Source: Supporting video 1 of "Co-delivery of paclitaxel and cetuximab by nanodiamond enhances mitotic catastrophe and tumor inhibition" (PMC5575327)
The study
The authors attach paclitaxel (PTX), a drug that acts on microtubules, to carbon nanodiamond particles (ND) to make ND-PTX, in some experiments also adding the anti-EGFR antibody cetuximab. They test what these conjugates do to human colorectal cancer cell lines in culture and to tumours in mice.

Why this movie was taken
It is the live record of cultured human colorectal cancer cells treated with ND-PTX, without cetuximab. Imaging started immediately after treatment, on a live-cell microscope (Olympus IX71) in phase contrast. There is no fluorescent marker; the purple tint is not a label. There is one panel and no untreated control in the file. The text cited with the video does not name the cell line (RKO is likely, as it is used in most ND-PTX experiments; HCT116 and SW620 were also used) or give the dose. The printed clock runs from 0.0 h to 24.0 h over 49 frames, so about 0.5 h per frame if evenly spaced. No scale bar is known.

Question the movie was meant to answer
How do the shape and behaviour of individual cells change, if at all, during 24 h with ND-PTX, and when?

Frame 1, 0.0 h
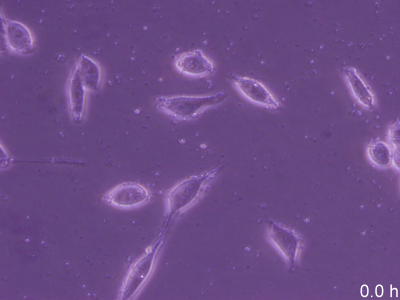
These are human colorectal cancer cells growing sparsely on a culture surface, each held by adhesions and shaped by actin pulling against them, with microtubules supporting long extensions and carrying cargo. Microtubules constantly grow and shrink, and at division they are rebuilt into a spindle while the cell rounds up. From other work, paclitaxel binds β-tubulin and suppresses this turnover; chromosomes then attach poorly, the spindle checkpoint holds the cell in mitosis, and it may die there or slip out undivided, often with several nuclei. Carried on nanodiamond, the drug probably enters largely by endocytosis, so its action may depend on uptake and release. Because cells reach mitosis at different times, any arrest should appear cell by cell.

At 0 h the roughly 15 cells look like a living interphase population: most are spread into spindles or ovals with tapered ends, and two are joined by long, thin processes. One cell at the left edge extends a very long, straight process. None is clearly a mitotic sphere, although a compact cell in the cluster at the right edge is less spread. No cell is obviously blebbing or fragmenting. The scattered specks could be debris or nanodiamond aggregates; phase contrast cannot identify them or show the microtubules.

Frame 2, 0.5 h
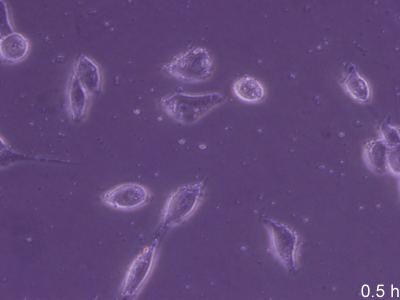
The cells are still actively remodelling their adhesions and actin, and one has pulled in completely. The spindle cell right of the central pair has lost both tapered ends and become a compact, bright-edged, nearly round body. Such rounding fits entry into mitosis, where adhesions are dismantled and cortical actomyosin tightens. However, its interior is granular with no visible chromosome plate, so a temporary detachment is also possible. The cell at the upper left edge has rounded too, still touching a spread neighbour that lies mostly out of view.

Other cells go different ways: the upper central cell spreads flatter, while the upper cell of the linked pair and the cell at the far right shorten. The far-right cell leaves a thin process toward the right-hand cluster. The compact cell in that cluster has flattened, which argues against its having been mitotic.

Such mixed changes look like ordinary motility and cycling. It is probably too early to credit paclitaxel, especially without a control; how long the round cells stay round will be more telling.

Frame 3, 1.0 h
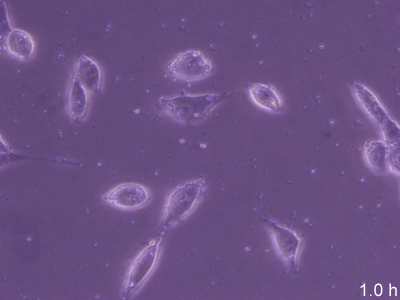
The cells are adhering, pulling and moving, but the order of the first images is uncertain, so I do not read this one as a set of reversals. Several cells look intermediate between 0 and 0.5 h: the cell right of the central pair is a shorter spindle than at 0 h but not yet round, the upper left cell is still oval, and the upper central cell is only slightly spread, with no tail. The images printed 0.5 and 1.0 h may therefore be exchanged. If so, the right-hand neighbour first drew in its tapered ends and then rounded, and its single round phase has not yet been timed. My suggestion of mitotic entry stays open.

The far-right cell is here a long spindle whose inner end meets a darker, flat cell of the right-hand cluster. In the 0.5 h image it is short, with a thin process toward that cluster. The simplest sequence is that the spindle let go of its contact and contracted, leaving a retraction fibre; if the printed order is right, the process drew it in instead.

Either way, adhesion and actin contraction work, and there is no sign yet of mitotic arrest or death. That does not exclude early drug binding to microtubules.

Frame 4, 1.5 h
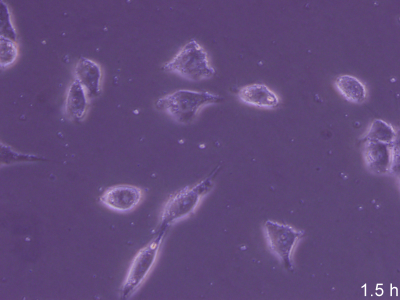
The cells are still making and releasing adhesions. Compared with 1.0 h, the far-right spindle has shortened into a compact oval near its outer end, leaving a gap to the right-hand cluster, possibly bridged by a faint thread. The adhesion on the cluster side probably gave way and actomyosin pulled that end in. The separate flat cell on top of the cluster was probably the darker part seen at the spindle's base.

Elsewhere, the left-edge cell has pulled back much of its long process, while the upper linked cell extends a thin one away from its partner. The upper central and lower right cells have become angular, as if pulling on several adhesions. The cell right of the central pair has tapered ends, so it is not locked in a round state. Processes can therefore still form and retract.

The upper left cell stays round, now partly out of view, so mitosis remains possible there. No cell is clearly arrested or dying.

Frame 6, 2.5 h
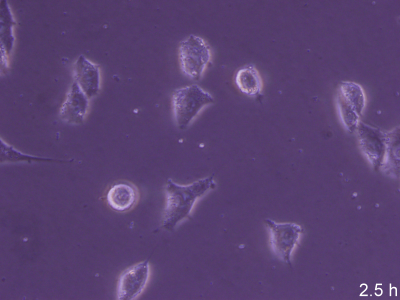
One cell has now rounded up convincingly enough to be a candidate for mitosis. The cell left of the linked pair was oval and tapered in the 1.5 and 2.0 h images and is a high, bright-edged sphere at 2.5 h, with a small remnant at its former tip. Releasing adhesions while the actomyosin cortex stiffens would do this, but no chromosome plate is visible, so simple detachment remains possible.

The cell right of the central pair is a caution: it is round at 2.0 h but compact with a short process at its lower end at 2.5 h. The 2.0 h image matches 0.5 h better than it matches 1.5 h, which suggests that neighbouring early images are printed in exchanged order (0.5 with 1.0 h, 1.5 with 2.0 h). Read that way, this cell rounded once, reattached as a spindle and then contracted, without dividing.

The round upper left cell has moved out of view, leaving its spread neighbour at the edge, so its fate is unknown. The linked cells have pulled apart, and the upper one spread broadly. Two bodies now lie at the far-right cell's position, probably because the upper cluster cell moved beside it; no rounding preceded this, which argues against division. The left-edge process reaches farther than at 1.5 h, so extension still works.

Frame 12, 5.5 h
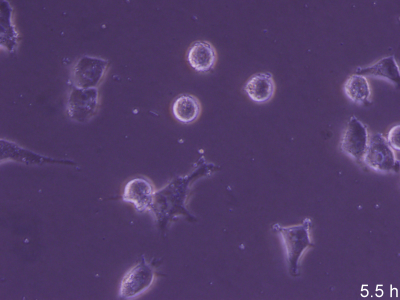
More cells are now rounding up, as cells entering mitosis under paclitaxel might, but the first candidate has lost its clean spherical shape without visibly dividing. The cell left of the formerly linked pair stayed spherical to 4.0 h, then became pointed and ragged at its lower edge in the 4.5 and 5.0 h images; at 5.5 h it is still high and compact, touching its spread neighbour. Mitotic exit without cleavage could explain this, but paclitaxel arrest usually lasts longer in other work, so partial reattachment of a non-mitotic cell, or early cortical blebbing, is as plausible.

The central pair differ in pace: the lower cell became oval by 4.5 h and round by 5.5 h, whereas the upper one was still a spindle at 5.0 h and is a sphere at 5.5 h. Their right-hand neighbour is tapered in the 3.0 h image, which probably precedes 2.5 h, and afterwards stays mostly compact. Another sphere appeared beside the right-hand cluster by about 4.5–5.0 h, where a flat neighbour with a clear nucleus stays spread.

Most others also remain spread, including the lower right cell, pulling on knobbed tips. Such staggered rounding is consistent with cell-cycle timing, but arrest remains unproven. Neighbouring images in this stretch still seem exchanged, so timings here are good only to about half an hour.

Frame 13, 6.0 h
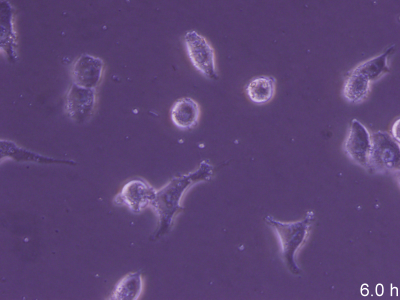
The upper cell of the central pair is most likely caught here just before it rounds, not respreading after it. It is a pointed spindle, as at 4.5 and 5.0 h, although the 5.5 h image shows a sphere. Its lower partner is likewise less perfectly round, with a small bump at its margin, and the far-right cells are less separated than at 5.5 h. The images printed 5.5 and 6.0 h therefore seem exchanged, like earlier neighbours. Read that way, both members of the pair pass steadily from spread to round, and the upper one remains a mitotic candidate.

Their right-hand neighbour stays compact, as does the sphere beside the right-hand cluster, so these remain possible arrests. The neighbour carries small surface bumps and rounded inclusions, perhaps early blebs or vesicles, but its edge is intact. The cell left of the spread one pushes out uneven lobes, which could be blebbing or an attempt to reattach.

At the far right, the upper cell stretches away from its more compact partner while still touching it, probably starting to crawl off. The lower right cell still pulls between its tips, curving its sides inward. None is clearly dying.

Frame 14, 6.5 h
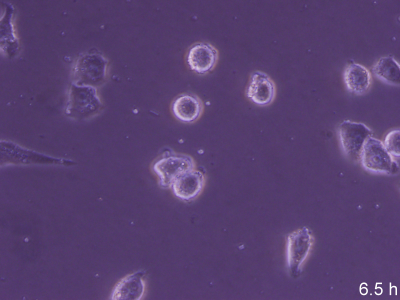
The cells are losing adhesion and pulling inward, most strikingly the broadly spread cell below the central pair. It has probably drawn in its knobbed process and tail to become the sphere now pressed against its lobed neighbour. That neighbour sits closer to the sphere's former process and was perhaps dragged there by their contact; because both changed so much, their identities could be swapped. The rounding could be mitotic entry, but no chromosome plate is visible.

The upper central cell is spherical, as in the 5.5 h image, so it has most simply stayed round since a single rounding, which keeps mitosis plausible. Its lower partner stays smooth and round, still a possible arrest, while their right-hand neighbour now carries a granular, lumpy cap, probably blebs, though its remaining edge looks intact.

The lower right cell has released its widely spaced upper tips, and the far-right pair has separated. The left-hand pair remains flat, so contraction is not uniform. None has clearly divided or died.

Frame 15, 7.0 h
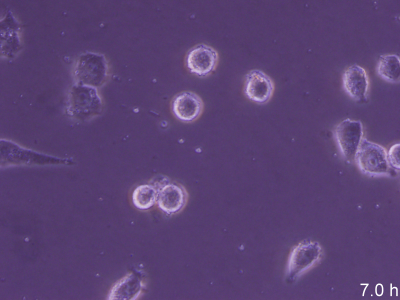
The lobed cell below the central pair has gathered most of its body into a small, high sphere, probably as the actomyosin cortex tightened and adhesions let go. A thin, granular lobe remains between it and the larger sphere, which keeps its former size. The lobe could be a large bleb or leftover cytoplasm. Unequal cleavage of the lobed cell is also possible, but no furrow or chromosome plate is visible, so I would not call this division.

The central pair's right-hand neighbour has mostly drawn in its lumpy cap, leaving a fringe of fine bumps. This favours reversible blebbing, with the cortex reforming under the bulges, over breakup at this point. The pair themselves stay round, the lower one now for 1.5 h, as does the sphere beside the right-hand cluster, round for about 2.5 h; mitotic delay remains possible.

Contraction is still not uniform: the left-hand pair stays flat, while the lower right cell becomes a tailed teardrop and the upper far-right cell regains a tail. No death is evident.

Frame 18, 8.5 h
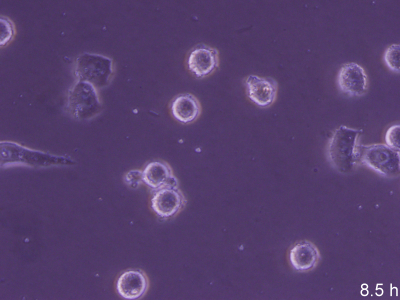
More cells are now giving up their adhesions and rounding, and few are respreading, so the population looks increasingly like one accumulating in delayed mitosis. The spread cell at the upper left edge, the neighbour of the round cell that left the field earlier, becomes a sphere by 8.0 h; the lower right teardrop draws in its tail by 7.5 h and is round by 8.0 h, and the bottom cell follows by 8.5 h. The lower central cell has stayed round for 3 h and the sphere beside the right-hand cluster for about 4 h, longer than a typical unperturbed mitosis. Paclitaxel-induced checkpoint arrest is therefore plausible, though chromosomes remain unseen.

The lobed cell shunts its contents between lobes: the body fills the former lobe's side by 7.5 h, flattens at 8.0 h, then becomes a sphere with granular lobes on opposite sides. Unstable cortical contraction explains this better than the unequal cleavage I considered. The central pair's right-hand neighbour also bulges, smooths and bulges again, so its blebbing remains dynamic.

The left-hand pair, the left-edge cell and the flat cells of the right-hand cluster stay spread, consistent with unsynchronised entry.

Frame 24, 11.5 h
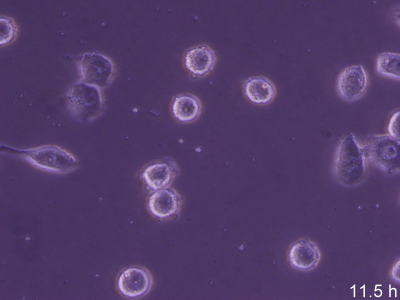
The rounded cells are now holding their state, as a sustained mitotic block would predict. None of the fully visible spheres divides or respreads. The lower central cell has been round for about 6 h, the upper one for about 5.5 h, the larger sphere below them for about 5 h, and the sphere beside the right-hand cluster for about 7 h. Paclitaxel-stabilised spindles failing to satisfy the checkpoint would explain this, though persistent non-mitotic detachment remains possible.

Their right-hand neighbour draws in its bulge by about 10.5 h, so its cortex still recovers. The lobed cell keeps shifting its contents from side to side without cleaving.

Spread cells remain motile: the left-edge cell moves its body inward, trailing a thin tail. At the upper right edge a round cell flattens by 9.0 h, and two bodies appear by 9.5 h; division or an arriving neighbour could explain this, so a universal block is not shown. No cell is clearly dying.

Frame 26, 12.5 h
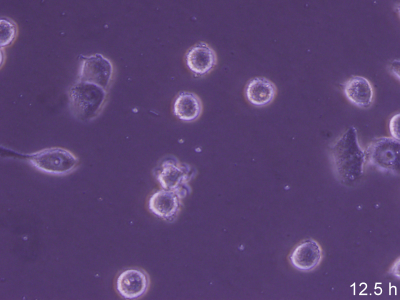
The lobed cell below the central pair has gone from shunting its contents between one or two lobes to blebbing over much of its surface, the strongest candidate for a dying cell so far. By 12.0 h several rounded blebs cap its upper side, and by 12.5 h more cluster around a smaller, angular body, including beside its spherical neighbour. Actomyosin is probably squeezing cytoplasm out wherever membrane detaches from cortex. In apoptosis, caspase-activated ROCK1 drives such contraction, but these blebs remain attached and this cell has recovered before, so death is not established.

The larger sphere, the central pair and the bottom cell stay round and undivided, still consistent with mitotic arrest. The lower right cell becomes slightly oval with a blunt corner, perhaps starting to reattach. The upper far-right cell shifts its pointed tip around its edge and becomes more compact.

A second round body appears under the upper left sphere, but division and arrival from outside cannot be separated there. The left-hand pair remains spread.

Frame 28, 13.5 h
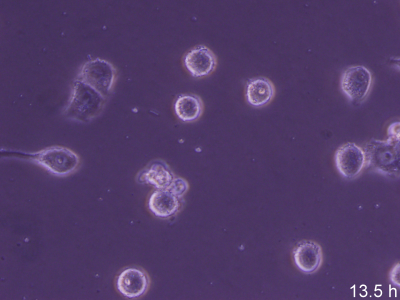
The lobed cell keeps blebbing, but its blebs are still being rebuilt. Several small blebs give way to one broad bulge by 13.0 h, and by 13.5 h new ones cover its upper and left sides while a round lobe sits beside its spherical neighbour. Recurrent actomyosin contraction is still working, so this is probably a prolonged, perhaps pre-apoptotic, state rather than completed death.

The flat lower far-right cell was still spread at 13.0 h, but by 13.5 h it has detached most of its margin and become a high oval. That is another candidate for mitotic entry, though simple retraction could look the same.

The sphere beside the right-hand cluster, round for about 8.5 h, becomes a smaller sphere with lumpy material beneath by 13.5 h. Blebbing after prolonged arrest would fit, but it is cut off by the field edge, so unequal cleavage cannot be excluded.

The central pair and larger sphere stay undivided, now round for 7–8 h, while the left-hand pair remains spread.

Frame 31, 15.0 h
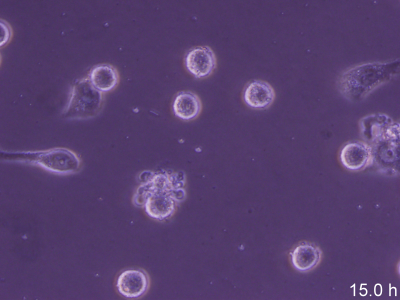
Cells are still leaving the spread state one at a time, as unsynchronised mitotic entry would predict. The upper cell of the left-hand pair, flat and attached at 14.5 h, is a clean sphere by 15.0 h, while its partner stays spread. The lower far-right cell completes its rounding by 14.0 h and holds it. The central pair, now round for about 8.5–9.5 h, still has not divided. The lower right cell has become rounder, so my suggestion that it was reattaching looks wrong.

Two cells look closer to death. The lobed cell breaks into many small blebs by 14.0 h, which then crowd around its spherical neighbour; some could now come from that neighbour. The former sphere beside the right-hand cluster pushes out large, changing lobes, favouring blebbing over unequal cleavage. Death after long arrest fits, but neither cell has clearly fragmented.

The upper far-right cell respreads by 14.5 h with a broad extension, so adhesion and protrusion still work there.

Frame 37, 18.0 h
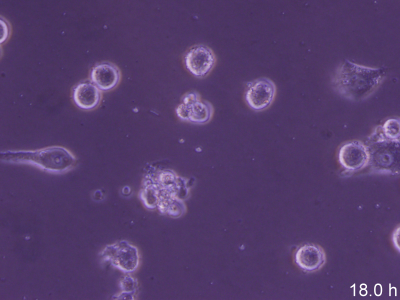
Rounded cells are now losing their form abruptly without visibly dividing, probably by apoptosis out of prolonged mitotic arrest. The bottom cell, round for about 7 h, collapses into a ragged, blebbing body by 16.0 h and later trails smaller lobes. The larger sphere (about 11 h) and lower central cell (about 12 h) stay smooth until 17.0 h, then break into lobes by 17.5 h. The sphere's late collapse means the earlier blebs around it came mainly from its lobed neighbour. That neighbour shrinks to a small round core, and a rounded body lies free nearby from 16.0 h, the clearest fragmentation yet.

Not every lobed cell is falling apart. The cell above the right-hand cluster, widely lobed at 15.0 h, gathers into a smaller sphere by 16.5 h, with blebs still beside it. The lower far-right sphere puts out a clear lobe by 16.5 h, which has shrunk by 18.0 h.

Each collapse takes half an hour or less after very different delays. In other work, death signals build slowly during arrest until caspases fire abruptly; that would fit, but neither caspases nor chromosomes are visible. The second left-hand cell rounds by 16.0 h, so entry continues. The left-edge and upper far-right cells stay spread, arguing against general toxicity.

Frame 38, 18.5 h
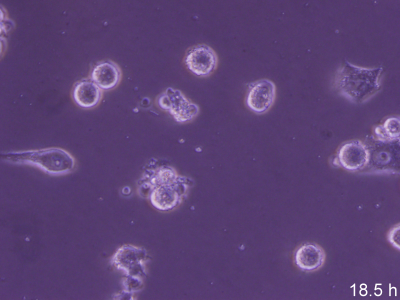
The dying cells are still mechanically active, and one has partly reversed its collapse. The larger sphere below the central pair, broken into lobes at 18.0 h, has gathered its contents into a single high, granular sphere beside its neighbour's small core. Its actomyosin cortex must therefore still contract and reseal. I was too quick to treat its lobing as death; it more likely marks a blebbing phase that may yet end in death.

The lower central cell goes on reshaping. Its few large lobes give way to a granular, elongated body with small blebs and one rounded side lobe. A small round body now lies free nearby, but it could have drifted in. The pair's right-hand neighbour has become oval.

Irregular lobes now lie where the upper left sphere was, but the field edge hides whether it is blebbing or being pushed by neighbours. The lower far-right cell keeps a small lobe at its margin, smaller than at 16.5–17.5 h, so that bulge is being drawn in. The upper central cell, round for about 12 h, the lower right cell and the left-hand pair stay round and undivided, so time to blebbing varies widely.

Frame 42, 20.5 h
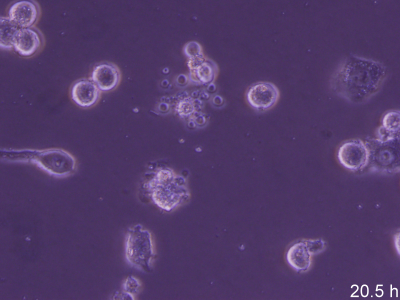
The lower central cell has now broken apart, the clearest apoptotic-looking death so far. Its blebs multiply by 19.0 h, and by 19.5 h round bodies ring a shrunken core; these later lie separated around it. The upper central cell, round for about 14.5 h, holds its shape to 20.0 h, then splits into lobes by 20.5 h, when the lower right cell, round for about 12 h, also extrudes a large lobe. Abrupt failure after long, undivided rounding fits death from mitotic arrest.

The bottom cell takes another course: by 20.0 h it is elongated, flatter and ragged-ended, leaving its small lobes behind. My earlier reading of its collapse as death was premature; it may have slipped out of mitosis undivided, or cast off unequal pieces while leaving it, and be reattaching, though nuclei are not visible.

The larger sphere becomes lumpy again by 20.5 h, whereas the lower far-right cell has drawn in its lobe, and the central pair's right-hand neighbour, pointed at one end at 19.5 h, is round again. Two spheres and a flatter granular cell now sit at the upper left edge. Each sphere is as large as the other rounded cells, so they are more likely arriving neighbours than two halves of one. The left-hand pair stays round, and the left-edge and upper far-right cells remain spread.

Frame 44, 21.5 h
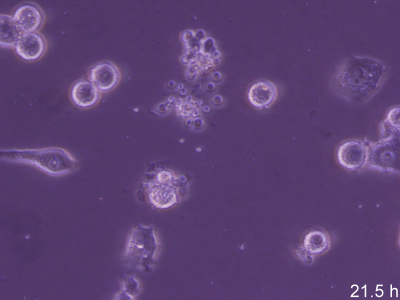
The upper central cell is now dismantling itself. Its few large lobes at 20.5 h become a granular core with smooth, dark blebs by 21.0 h, then a cluster of many small blebs by 21.5 h. Like its lower partner, whose remains barely change, it is probably executing apoptosis after long, undivided rounding.

The lower right cell is still mechanically active. Its body moves into the former lobe's side by 21.0 h and becomes a small sphere by 21.5 h, leaving a ragged lobe where the body had been. Cortical actomyosin probably squeezed the cytoplasm across, so I was premature to group it with abrupt death. The larger sphere also regathers beside its neighbour's core.

The bottom cell extends several pointed processes by 21.0 h, then draws in the longest while staying flattened. This strengthens the case for reattachment, possibly after mitotic slippage. The left-hand pair and lower far-right cell stay round, while the left-edge and upper far-right cells remain spread.

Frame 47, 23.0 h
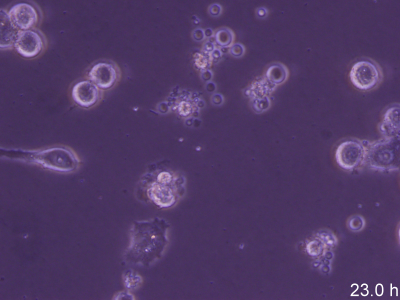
Cells are still passing from attachment to rounding to break-up, each on its own schedule. The central pair's right-hand neighbour, undivided since it drew in its bulge at about 10.5 h and mostly smooth apart from an oval, pointed phase at 18–20 h, splits into a granular core with two large, clear lobes between 22.0 and 22.5 h. Its earlier blebs were drawn back in, so death is likely but not settled.

The lower right cell breaks into a lumpy cluster by 22.0 h, then into a small core with blebs, and one rounded body lies free by 23.0 h. This now looks like death, so its earlier shunting of contents was probably a prelude. The upper central cell's blebs become separate bodies around a shrinking core, as apoptotic bodies would.

The upper far-right cell, spread since 14.5 h, draws in and is a sphere by 22.5 h, perhaps a late mitotic entry. The bottom cell spreads wider and flatter, strengthening reattachment, possibly after slippage. The left-hand pair and lower far-right cell stay round.

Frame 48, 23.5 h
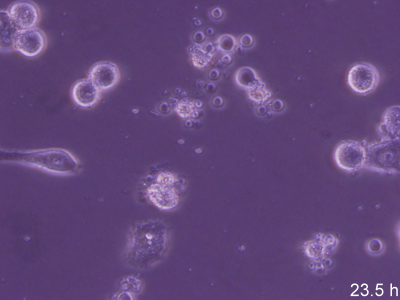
The central pair's right-hand neighbour is now coming apart, which makes the death I left unsettled at 23.0 h much more likely. Its granular core is smaller. The lower lobe has given way to two separate round bodies, while the large, clear upper lobe persists from 22.5 h and has swung to the other side of the core, as a loosely tethered bleb would, joined through small blebs. Its clear contents suggest mostly fluid cytoplasm with few organelles, as expected where membrane has lifted from the actin cortex.

Beside the lower right cell, the round body drifts away freely, so it has truly detached. The upper central cell's fragments also shift around its core. A small focus change makes all the cores look grainier, so I read nothing into their texture.

The bottom cell loses its pointed corners but stays flat. The left-hand pair, round for about 7.5–8.5 h, and both far-right spheres remain undivided, while the left-edge cell stays spread.

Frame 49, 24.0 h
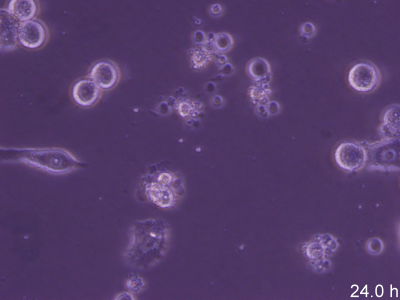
The central pair's right-hand neighbour is still breaking up. Its core is smaller, and a cord of small blebs now separates it from the large clear lobe, which remains attached. The upper central cell's remains are loosening too: one round body has left its side, and a similar one, with small fragments, now lies toward the upper far-right sphere, though it may have drifted in. This continued fragmentation fits late apoptosis, but no caspase or DNA marker confirms it.

The left-edge cell puts out a new pointed process, so actin-driven protrusion still works, and the flat cell of the right-hand cluster, with its clear nucleus, is also still spread. The bottom cell stays flat. The left-hand pair (about 8–9 h) and lower far-right cell (about 10 h) remain round and undivided, as do the two upper left spheres.

Over 24 h, most cells rounded at different times and stayed undivided for hours; several then blebbed apart abruptly. Mitotic arrest followed by death is the likeliest reading, with one possible slippage. Without an untreated control or visible chromosomes, neither arrest nor its cause is proven here.

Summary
Adherent cells stay spread by pulling with actin on their adhesions. At mitosis they round up and build a spindle from rapidly turning-over microtubules. From other work, paclitaxel suppresses that turnover and holds cells at the spindle checkpoint. At 0 h nearly all cells were spread, and for about 5 h they moved and reshaped; the central pair's right-hand neighbour rounded briefly and respread. From about 5.5 to 8.5 h many rounded lastingly, including the central pair, the lower right cell and the bottom cell. At 11.5 h these were still undivided, and the left-hand pair joined them by 15–16 h. After about 12–14.5 h of rounding, several cells lost cortical integrity abruptly: the lower central cell by 17.5 h, the upper central by 20.5 h and the lower right from 20.5 h. The right-hand neighbour, mostly compact since about 4 h, split by 22.5 h. They ended as blebs and separate bodies around small cores, probably by apoptosis. The bottom cell flattened again from about 20 h, while the left-edge cell and a flat cell of the right-hand cluster stayed spread.

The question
The movie answers partly. It clearly shows shape and timing: spread, motile cells (0 h) round up one by one, mainly from 5.5 h (5.5 and 11.5 h frames), stay undivided for hours, then bleb and break up, mostly from about 16–18 h (18.5 and 24.0 h frames). Not every cell follows this path; some are still round at 24 h, one round cell respread and at least two never rounded. Images printed 0.5–6.0 h appear exchanged in neighbouring pairs: cell outlines and a settling rod-shaped particle run smoothly only if each pair is swapped. Half-hour reversals there should not be read as biology; later images run in order. Mitotic arrest followed by apoptosis is the likeliest reading, but chromosomes and caspases are unseen. With no untreated or nanodiamond-only control, the movie cannot attribute these changes to ND-PTX or exclude non-mitotic detachment.

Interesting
1. The bottom cell rounds, becomes ragged and sheds small bodies, then spreads flat (8.5–24 h). It may have slipped from mitosis undivided, becoming a multinucleate survivor, or cast off unequal pieces in an abortive multipolar exit. In other work 98% of RKO cells in 0.1 µM paclitaxel died in mitosis (PMC5997697), so slippage would be unusual if this is RKO at such a dose; lower exposure can favour multipolar division over arrest (PMC10602348). Moderate confidence in exit; blebbing while dying loosely attached is possible. Test with H2B and cyclin B1 reporters, following such cells for days.

2. Blebbing can reverse for hours before break-up: the right-hand neighbour resealed by 10.5 h, the larger sphere regathered at 18.5 h, and the lower far-right sphere drew in a lobe between 16.5 and 19.5 h and stayed round. Cortical repair may outlast the first death signals, or blebbing may be separate from death. The reversals are clear; their meaning is uncertain. Test with membrane and myosin markers plus a caspase-3 sensor, with ROCK or caspase inhibitors.

3. The left-edge cell stays spread and motile for 24 h, with a nucleus and probable nucleolus visible once its body enters view at about 8 h; a flat cell in the right-hand cluster keeps a clear nucleus from about 4.5 h. An intact nucleus shows they are in interphase. They may be slow-cycling or carry little drug; two cells cannot distinguish these. Low confidence in the cause. Test with a FUCCI cell-cycle reporter and labelled nanodiamond to relate uptake and cell-cycle phase to fate.

